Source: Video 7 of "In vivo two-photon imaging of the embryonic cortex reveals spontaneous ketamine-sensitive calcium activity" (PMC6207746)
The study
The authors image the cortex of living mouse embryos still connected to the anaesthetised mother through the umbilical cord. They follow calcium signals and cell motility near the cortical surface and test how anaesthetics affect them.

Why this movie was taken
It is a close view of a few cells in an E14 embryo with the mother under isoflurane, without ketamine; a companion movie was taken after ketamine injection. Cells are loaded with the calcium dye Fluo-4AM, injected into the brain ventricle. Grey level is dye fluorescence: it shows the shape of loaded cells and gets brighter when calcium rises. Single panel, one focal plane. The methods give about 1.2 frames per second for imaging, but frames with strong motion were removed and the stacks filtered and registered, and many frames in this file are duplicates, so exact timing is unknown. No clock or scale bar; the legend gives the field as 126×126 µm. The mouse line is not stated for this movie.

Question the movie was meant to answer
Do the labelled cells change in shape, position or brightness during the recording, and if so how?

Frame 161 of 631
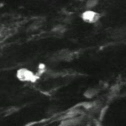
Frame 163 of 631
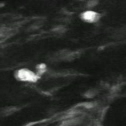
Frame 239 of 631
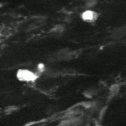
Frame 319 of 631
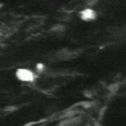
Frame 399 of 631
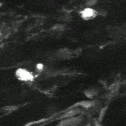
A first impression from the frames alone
Slow, reversible brightening confined to one motile cell comes before it pulls away from its stalk. Seen: the body fills to saturation by about 253-289 and falls back by about 325, without a matching rise in the rounded cell or the background. As it dims, the broad taper onto the stalk becomes a spike and then a separate bead. Established: calcium can activate actomyosin. Inference: a slow calcium elevation may come before detachment from the stalk. Saturation, cytoplasm thickening in the plane and a single episode prevent a causal claim.

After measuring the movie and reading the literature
Slow brightening of one shape-changing embryonic brain cell
One shape-changing cell in a living embryonic mouse brain (1 cell, 1 episode) brightened by about a fifth and spread in outline for roughly a minute, then faded while the stalk joining it to a bright bulb grew dimmer; the paper already plots the brightening, and neither its cause nor a link to the stalk can be settled from this movie.

This is one cell and one episode, and the tests that matter most for a calcium cause either could not be run or came out mixed. There is no calcium-insensitive dye, no z-stack and no unsaturated data. When I asked whether the bright phase is simply a brighter copy of the baseline cell, the answer was no: the needed scale factor varies from 1.45 to 2.39 with threshold, whereas a synthetic brightening gives a uniform 1.24 to 1.30. The outline grows by about a quarter and shrinks again, so spreading or thickening is part of the event.

The brightening itself is real. The summed body signal, bulb left out, climbs 22% to a peak at frame 261 and returns by about 325, with half-height from 245 to 307, near 50 s at 1.2 frames per second (inference). Clipping hides the true size. Neighbours change much less and landmarks hardly move, although the round cell and upper-left tissue are also slightly dimmer afterwards.

The claim about the stalk holds only in part. The bulb shows no matching rise. The upper stalk starts to dim before the body peaks, and the neck keeps fading to the end of the movie. At high gain a faint stalk with a bead remains at frame 613, so detachment is not seen. Neck width falls fastest near frame 293 at two of six thresholds and later at the others; the unthresholded column sum agrees with 293, but a width normalised to local brightness shows no lasting step.

The best reading is a slow calcium transient combined with spreading of the body, laid over continuous reshaping. Thickening without any calcium rise is almost as likely. None of three other movies shows the sequence: one cell in the ketamine movie brightens while rounding up and its process base dims, but that movie drifts; 0 of 14 spots in Video 5 qualify; Video 6 is too coarse in the four frames viewed.

The source paper already has the core. Figure 8b marks this cell as the morphing cell and Figure 8c plots the same kind of hump next to a sharp spike in an immobile cell, which I recover at frame 357. The text describes slower waveforms in motile cells, and a tendency to calcium-migration correlation in only 1 of 26 cells. Similar slow waves are known in explants. What is left as new is an order of events in one cell, with no shown cause. Interest is low.

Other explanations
1) Mainly cytoplasm or soma moving into or thickening in the plane, without a calcium rise (about 45%). For: area +25%, expansion-like threshold pattern, stalk base loses signal, rounding and brightening go together in 1 cell of Video 8. Against: stalk loss continues long after the body has faded, so it is not a simple exchange.
2) Whole-field focus shift or registration fault (about 3%). Against: landmarks stable, most ROIs nearly flat. For: small parallel decline in round cell and upper-left tissue.
3) Kalman filter used by the authors (about 2%): can explain the noisy start and early ramp, not a rise and fall in one cell.
4) Separate from the above: the sharp neck step near 293 as a threshold effect of fading (about 50%). For: date depends on threshold, normalised width shows no lasting step. Against: unthresholded column sum also falls fastest at 293.

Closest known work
PMC6207746 (opened): same movie and cell; already plots the slow brightening as calcium. Left as new: only the outline spreading and the order relative to stalk dimming, in 1 cell.
PMC10455361 (opened at passages): nearest independent paper. E15 cortex explants, GCaMP; projection neurons show slow waves of 1.26 F/F0 lasting 2.27 min, Cajal-Retzius cells spike, and calcium ratioed to tdTomato rises slowly during translocation. Same: slow low-amplitude waves in immature cells. Differs: ex vivo, ratio control, no stalk sequence in passages read.
PMC4701926 (opened at passages): same group's method in live embryos, laser-evoked waves.
PMC8487646 (opened at passages): lysosomal calcium release activates myosin II at the rear of dendritic cells; different cell, no such time course read.
PMC4424843 (abstract only): microglial calcium on injury.

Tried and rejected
First body ROI was misplaced and the bulb tracker jumped onto the body; those body and bulb numbers are not used. One script failed on an empty mask, rerun as a check. Whole-field drift and focus rejected as main cause. Pure brightness scaling tested with synthetic controls and rejected. Derivative cross-correlation of body and normalised neck width is weak (-0.34 to +0.37) with no interpretable peak. Search of 14 bright spots in Video 5 found no comparable stalk. Nine literature searches found no paper with this specific sequence.

